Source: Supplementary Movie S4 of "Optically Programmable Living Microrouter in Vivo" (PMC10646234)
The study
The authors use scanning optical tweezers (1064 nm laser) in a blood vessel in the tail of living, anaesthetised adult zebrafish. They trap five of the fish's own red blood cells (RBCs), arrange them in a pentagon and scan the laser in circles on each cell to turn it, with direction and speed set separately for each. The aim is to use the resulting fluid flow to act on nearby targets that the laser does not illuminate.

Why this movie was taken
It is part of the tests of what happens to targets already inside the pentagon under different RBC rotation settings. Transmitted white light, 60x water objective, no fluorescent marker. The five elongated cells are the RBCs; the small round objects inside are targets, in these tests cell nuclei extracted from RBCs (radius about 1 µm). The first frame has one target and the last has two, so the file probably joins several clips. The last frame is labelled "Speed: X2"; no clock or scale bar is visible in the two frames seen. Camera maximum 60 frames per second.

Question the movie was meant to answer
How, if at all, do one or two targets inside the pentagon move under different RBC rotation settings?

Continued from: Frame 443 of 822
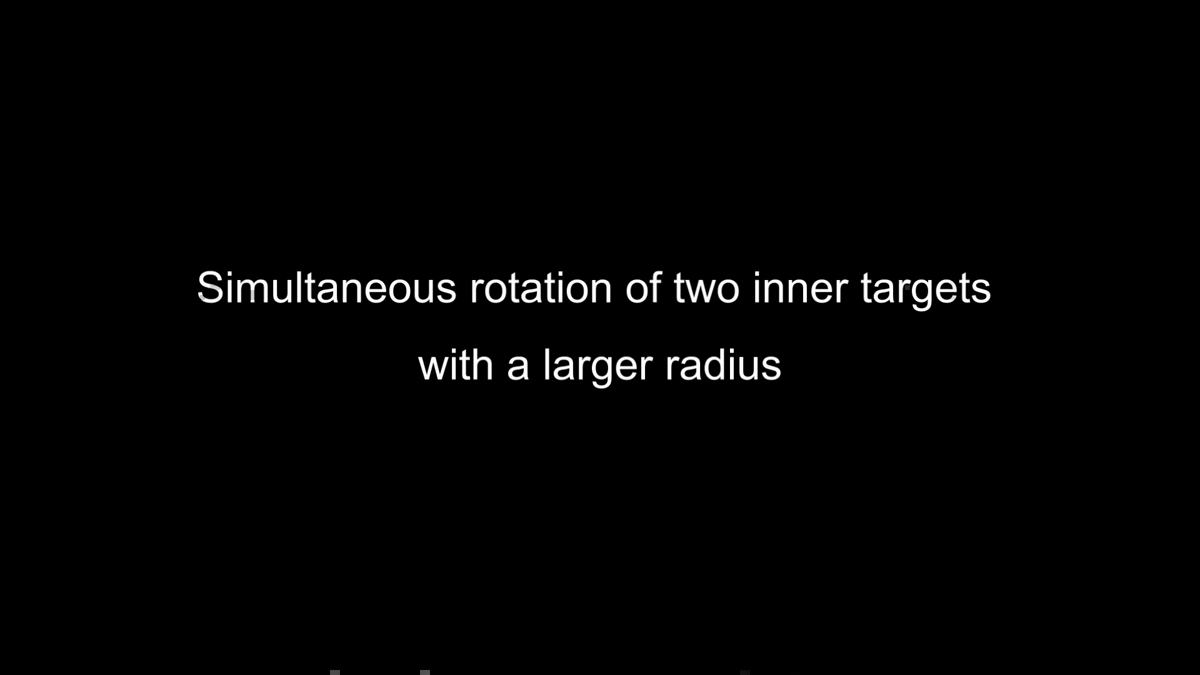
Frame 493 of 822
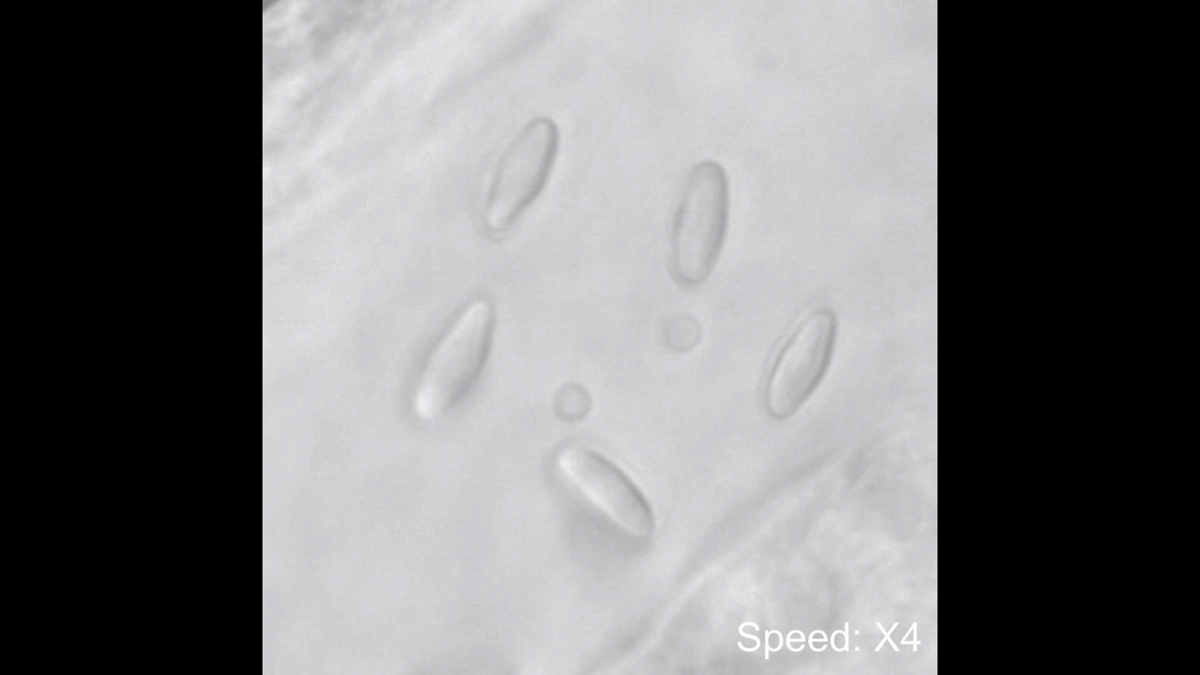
The two targets now sit far apart inside the five-RBC ring, with more than two target diameters of clear plasma between them, so "larger radius" most likely means a wider orbit, not bigger targets. They cannot be a rigid dumbbell here, and if they still circle together, the rotor-driven plasma must be carrying each one separately. This does not settle whether the earlier close pair was stuck, since these may be different nuclei.

Each target lies less than one diameter from the tip of an RBC, without visible contact. There the nearest rotor's flow should dominate, probably in pulses as the tip sweeps past. Their midpoint is about one diameter off the ring's centre, toward the wall-side RBC, so their paths may be unequal.

Four RBCs share a similar tilt while the wall-side one lies across them, suggesting a different phase or setting. This single view cannot show turning. Playback is now fourfold, so apparent speeds cannot be compared directly with the threefold clip.

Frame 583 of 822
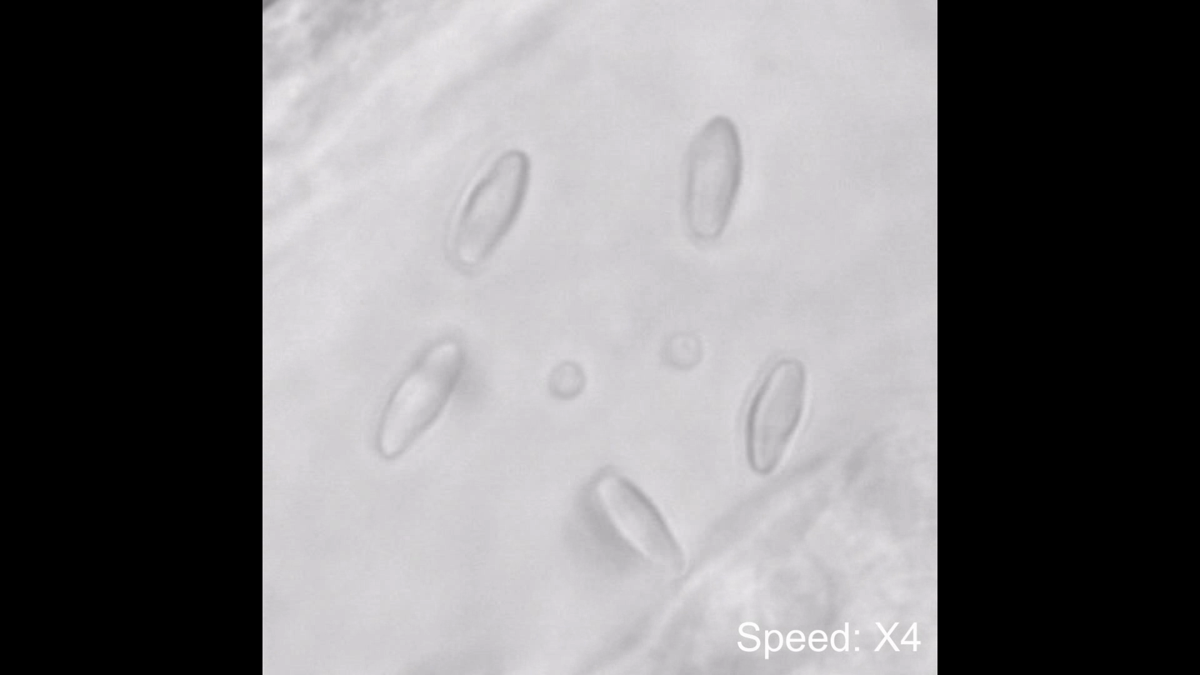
The plasma driven by the five RBCs now carries both separated targets counterclockwise through almost a full circuit in 90 frames, each returning to within about half a diameter of its starting place. The targets stay roughly three to four diameters apart, centre to centre, so each is carried separately by a shared swirl. That swirl is imperfect: their separation varies, the turning is uneven, and their midpoint loops about two diameters across before nearly closing. Neither target slips out between the cells, although the orbit passes near their tips. Changing target contrast suggests shifts in depth.

All five RBCs make full clockwise turns, one every 12 frames, with their centres circling at the same rate, if each takes the shorter way between closely spaced moments; the wall-side RBC keeps its phase offset. Clockwise rotors with a counterclockwise interior are what the gear idea predicts. The targets need about seven to eight RBC turns for one circuit, so each stroke moves them only a little way, as expected for weak flow at a distance.

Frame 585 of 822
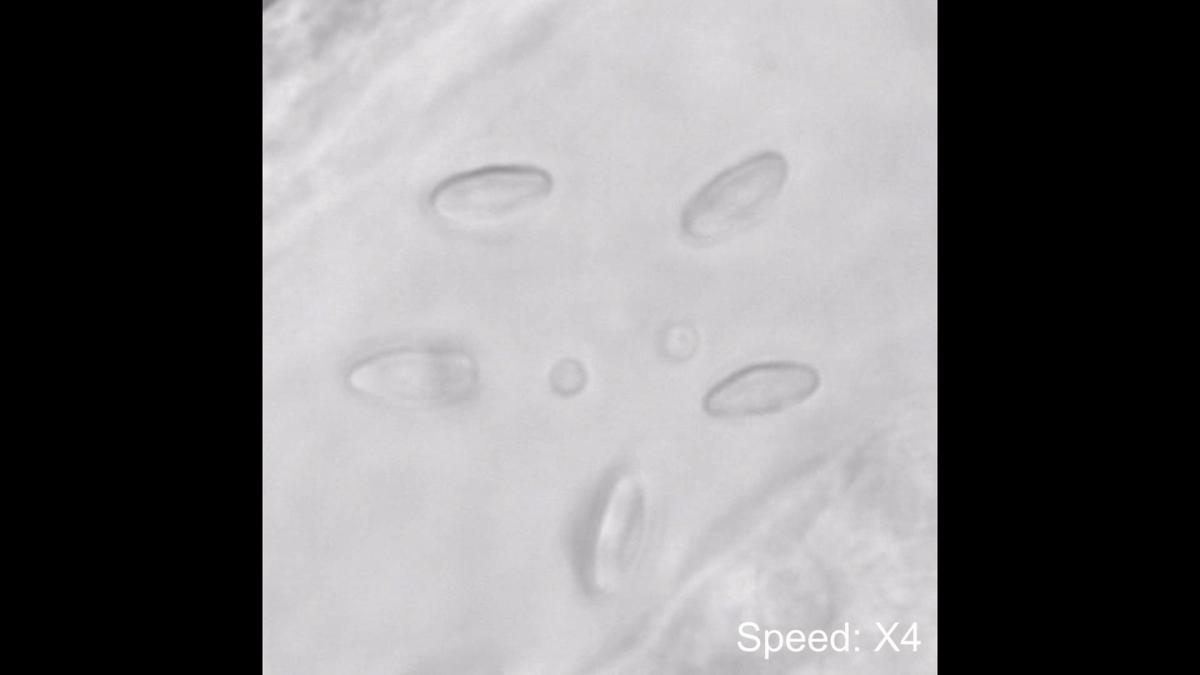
The five RBCs are driving the plasma together: within two frames each long axis swings about 45 to 60° clockwise, if the smallest possible turn is the true one. In each RBC the end facing the interior therefore sweeps counterclockwise around it, the drive the gear idea predicts. At fourfold playback an undetected faster turn remains possible, but the targets' counterclockwise circuit argues against a reversed one.

The targets respond unequally. The one beside the RBC nearest the wall-side cell moves about a quarter of its diameter, counterclockwise around the ring, as that RBC's centre shifts the same way and its end swings inward. Plasma moved by this neighbour probably carries the target, since a clear gap remains between them. The other target barely moves, perhaps because nearby contributions largely cancel there.

The wall-side RBC turns in the same sense and by a similar amount despite its phase offset, so this step continues the full turns that all five share.

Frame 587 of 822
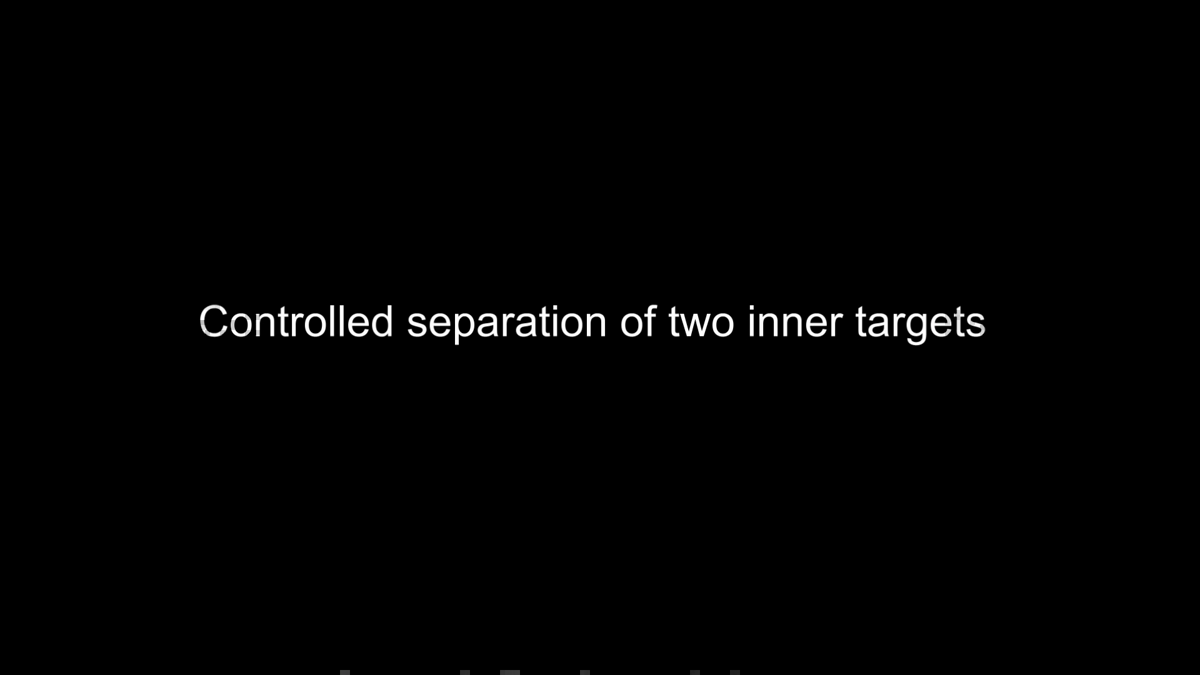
No cells are visible now: the wide-orbit clip has ended and a title card introduces "Controlled separation of two inner targets". Neither target can be followed past the cut.

Separation asks something different of the plasma. A steady swirl that turns like a solid body carries two targets around without changing their spacing, so pulling them apart needs a flow that differs between their positions. The RBCs could probably do this with mixed directions or unequal speeds, making plasma stretch away from a stagnation point between the targets. With five rotors, directions cannot alternate perfectly around the ring, so the pair may also drift as it parts. Shear between faster and slower parts of a swirl could also separate them, but along curved paths in the same sense.

If the targets start close and come apart, that pair at least was not firmly stuck.

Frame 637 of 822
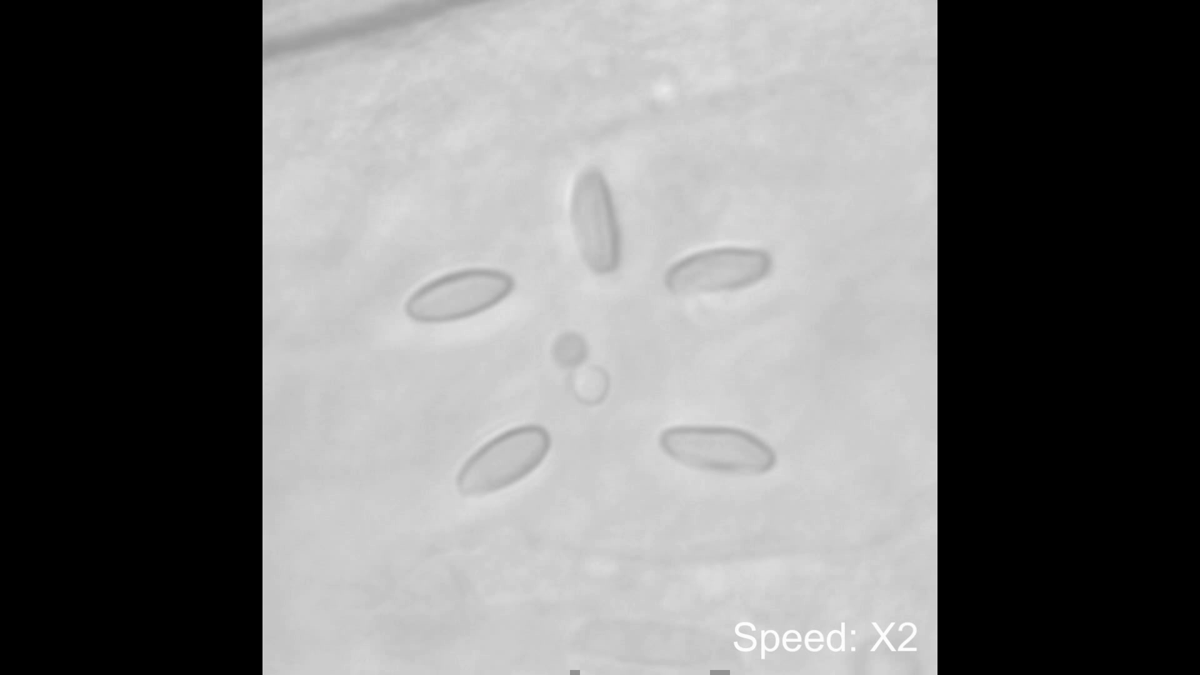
The separation test now starts from its hardest case: the two untouched targets sit with outlines touching, their centres about one diameter apart, inside the ring of five trapped RBCs. This single view after the title card cannot show whether the cells are turning or the pair is parting.

To part the targets, the plasma must move differently across only that short distance, and if they are truly close, fluid must first seep into the thin gap between them, so separation should probably begin slowly. One target looks dark and the other pale with a bright rim, probably because they lie at different depths, so they may not actually touch.

The pair lies roughly one diameter off the ring's centre, where the five pushes need not cancel, so it may also drift or circle. The RBCs' tilts differ, with one pointing nearly straight inward, consistent with separate phases or settings. Playback is now twofold.

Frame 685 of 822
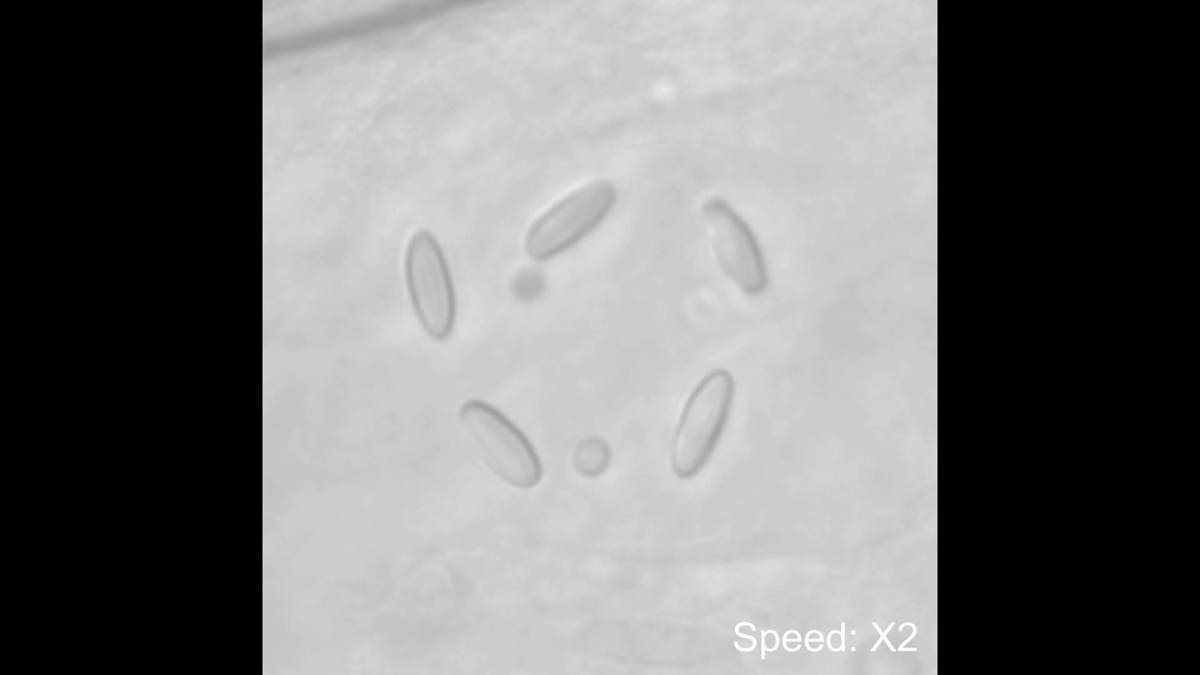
The plasma is now stretching between the two targets: they part from about one to nearly five diameters, centre to centre, along an axis that stays nearly fixed. Each travels about two diameters and their midpoint wanders by less than one, so strain away from a stagnation point fits better than shared swirl or plain drift.

Mixed RBC directions create it: two cells circle counterclockwise and three clockwise, each about once every 22 frames. Beside each target's exit, one clockwise and one counterclockwise neighbour both push plasma outward through the gap between them, while the opposed pairs to either side draw plasma inward. The wall-side RBC and one beside the pale target's gap linger at certain tilts and turn only about half as far per circle, probably slipping behind their traps.

Separation starts slowly, then accelerates, as expected when outward flow strengthens with distance from a stagnation point; fluid seeping into a narrow gap could add to the delay. This pair was therefore not firmly stuck. Both targets also shift together, away from the wall-side RBC when its end swings inward, suggesting a pulsed push.

One target now lies almost at that RBC's tip, where contact is possible. The other has entered the gap between the two opposite RBCs, so this flow may expel it.

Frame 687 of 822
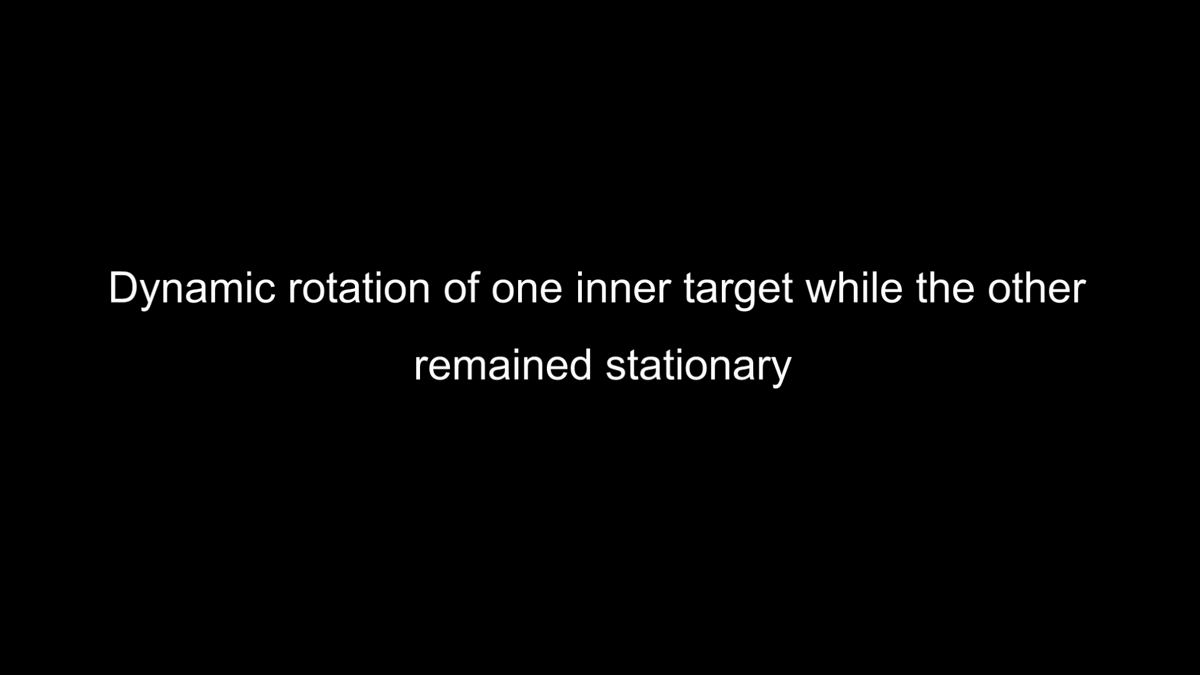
No cells are visible now: the separation clip has ended with one target in a gap between RBCs and the other almost at an RBC tip, so whether either escaped or touched a cell is unknown. The title card introduces "Dynamic rotation of one inner target while the other remained stationary".

This asks the plasma to move at one target and stay nearly still at the other. The five RBCs could do this with a swirl centred on the stationary target, whose pushes cancel there while the second target is carried around it. The central one should then still spin, though its smooth outline may hide that. Alternatively, unequal RBC speeds could place the swirl around the moving target and a separate quiet spot at the other.

Adhesion to the vessel wall could also hold a target still. Small shifts in step with the RBC strokes would argue that it is free; complete stillness would leave sticking possible. "Dynamic" may mean that the rotation is changed during the clip.

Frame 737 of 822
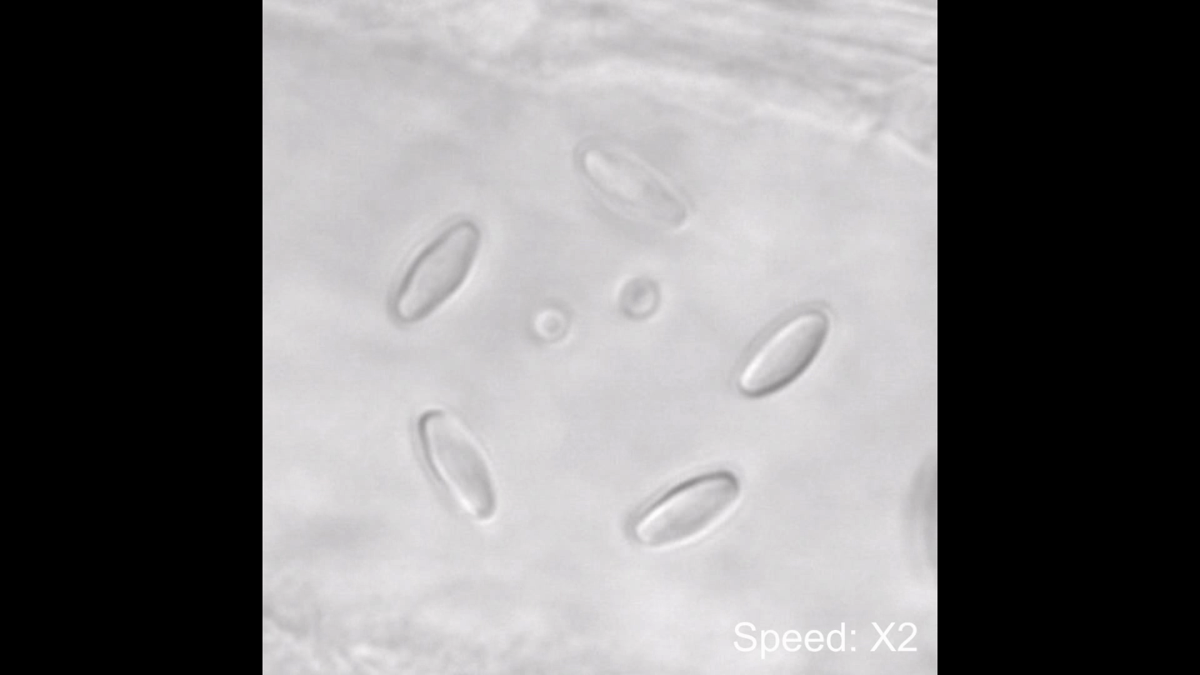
The five RBCs are again held around two untouched targets, but this single view after the title card cannot show which target will be moved or whether any cell is turning. It does weigh against my simplest idea, a balanced swirl centred on the stationary target: neither target is at the ring's middle. Each lies about one and a half to two diameters from it, on the side toward the wall-side RBC. Holding one still would therefore probably need unequal RBC speeds or directions that shift the quiet spot off-centre, unless the targets are first carried elsewhere.

About two target diameters separate their centres, leaving clear plasma between them, so they are not a stuck pair. The plasma must then change from nearly still to circulating over that short distance. One target looks darker and broader, the other small with a bright centre, probably reflecting different depths, although size could differ too. If so, they sample different layers of the flow.

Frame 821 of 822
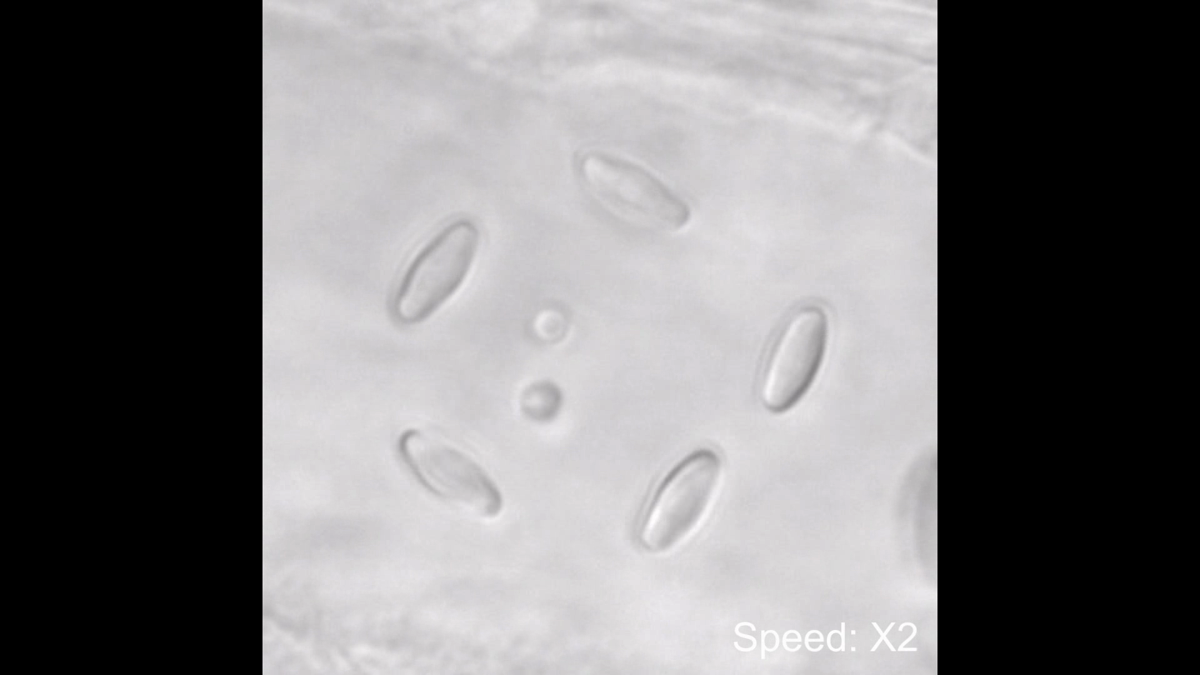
The rotor-driven plasma now carries the darker target clockwise through about 110° around the pale one, closing from slightly more to slightly less than two diameters and speeding up toward the end. Four RBCs circle counterclockwise, about once every 14 frames, as the gear idea requires, while the one nearest the still target stays put throughout, so its trap holds it at rest. The wall-side RBC pauses at one tilt and makes only about half a turn per circle, probably slipping behind its trap.

A resting rotor leaves the ring's pushes unbalanced, which could move the quiet centre of the swirl toward that cell, where the pale target lies. A quiet centre alone does not explain its stillness, however. A free target there should still spin and be nudged by each stroke, yet the pale one shows no spin and shifts by about 1% of its diameter, while the darker one jerks by a good part of a diameter per stroke and even the resting RBC quivers. A free body this small should probably also diffuse visibly. Adhesion or direct trapping is therefore the likelier hold. The darker target's changing contrast probably reflects spin or a shift in depth.

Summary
Five trapped RBCs act as small rotors in the tail vessel's plasma. Viscosity dominates there, so each moving cell drags fluid, and the combined flows carry targets that no RBC visibly pushes. Times are frame numbers, because playback speeds differ and no clock is shown.

In frames 101–209, five clockwise RBCs drive a single target counterclockwise in small stroke loops and a slower circuit, while it also spins counterclockwise. In 261–339 the RBCs turn counterclockwise, and target orbit and spin both become clockwise. Clockwise RBCs turn two close targets about each other through about 240° counterclockwise (391–441), and carry two separated ones almost a full counterclockwise circuit (493–583). In 637–685, two counterclockwise and three clockwise RBCs part a pair from about one to nearly five diameters, slowly at first, as suits stretching flow. In 737–821 one RBC rests and four turn counterclockwise; one target moves about 110° clockwise around another that stays still.

The gear idea, that rotors drive interior flow of the opposite sense, therefore fits every clip. Most RBCs turn fully as their centres circle; a few lag, making about half a turn per circle.

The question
The movie answers it largely. Uniform RBC rotation makes inner targets circle in the opposite sense (101–209, 261–339, 391–441, 493–583), mixed directions pull them apart (637–685), and resting one rotor accompanies motion of one target but not the other (737–821). The wide pair cannot be a rigid dumbbell, so plasma must carry each target.

Directions are inferred by taking the shorter turn between closely spaced moments; agreement with target motion in every clip supports this. True speeds are not displayed. No clip with all traps stopped was seen, so residual vessel flow is not fully excluded, although the reversal and the opposite target motions argue against it as the main cause.

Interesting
1. The still target (737–821) shows neither spin nor jitter, less even than the resting RBC. A quiet centre should still let a free nucleus spin and diffuse, so I favour adhesion or direct trapping, with moderate confidence. Stopping all RBCs, then switching off every trap, would show whether it drifts free.

2. Some RBCs look lumpy (101) or have curled ends (821), while others are smooth. Their nuclei may bulge between thin margins, or trap and flow stresses may bend the cells. Tilted viewing could mimic this, so confidence is low to moderate. Imaging the same cell untrapped, trapped and turning, with nuclear and membrane dyes, would separate these.

3. A bent blood cell outside the ring barely moves while a small body drifts (261–339). It could be adhering to the vessel wall, or lying in slower plasma; confidence is low. Depth imaging with labelled endothelium and tracer beads, plus a gentle optical pull, would test attachment.

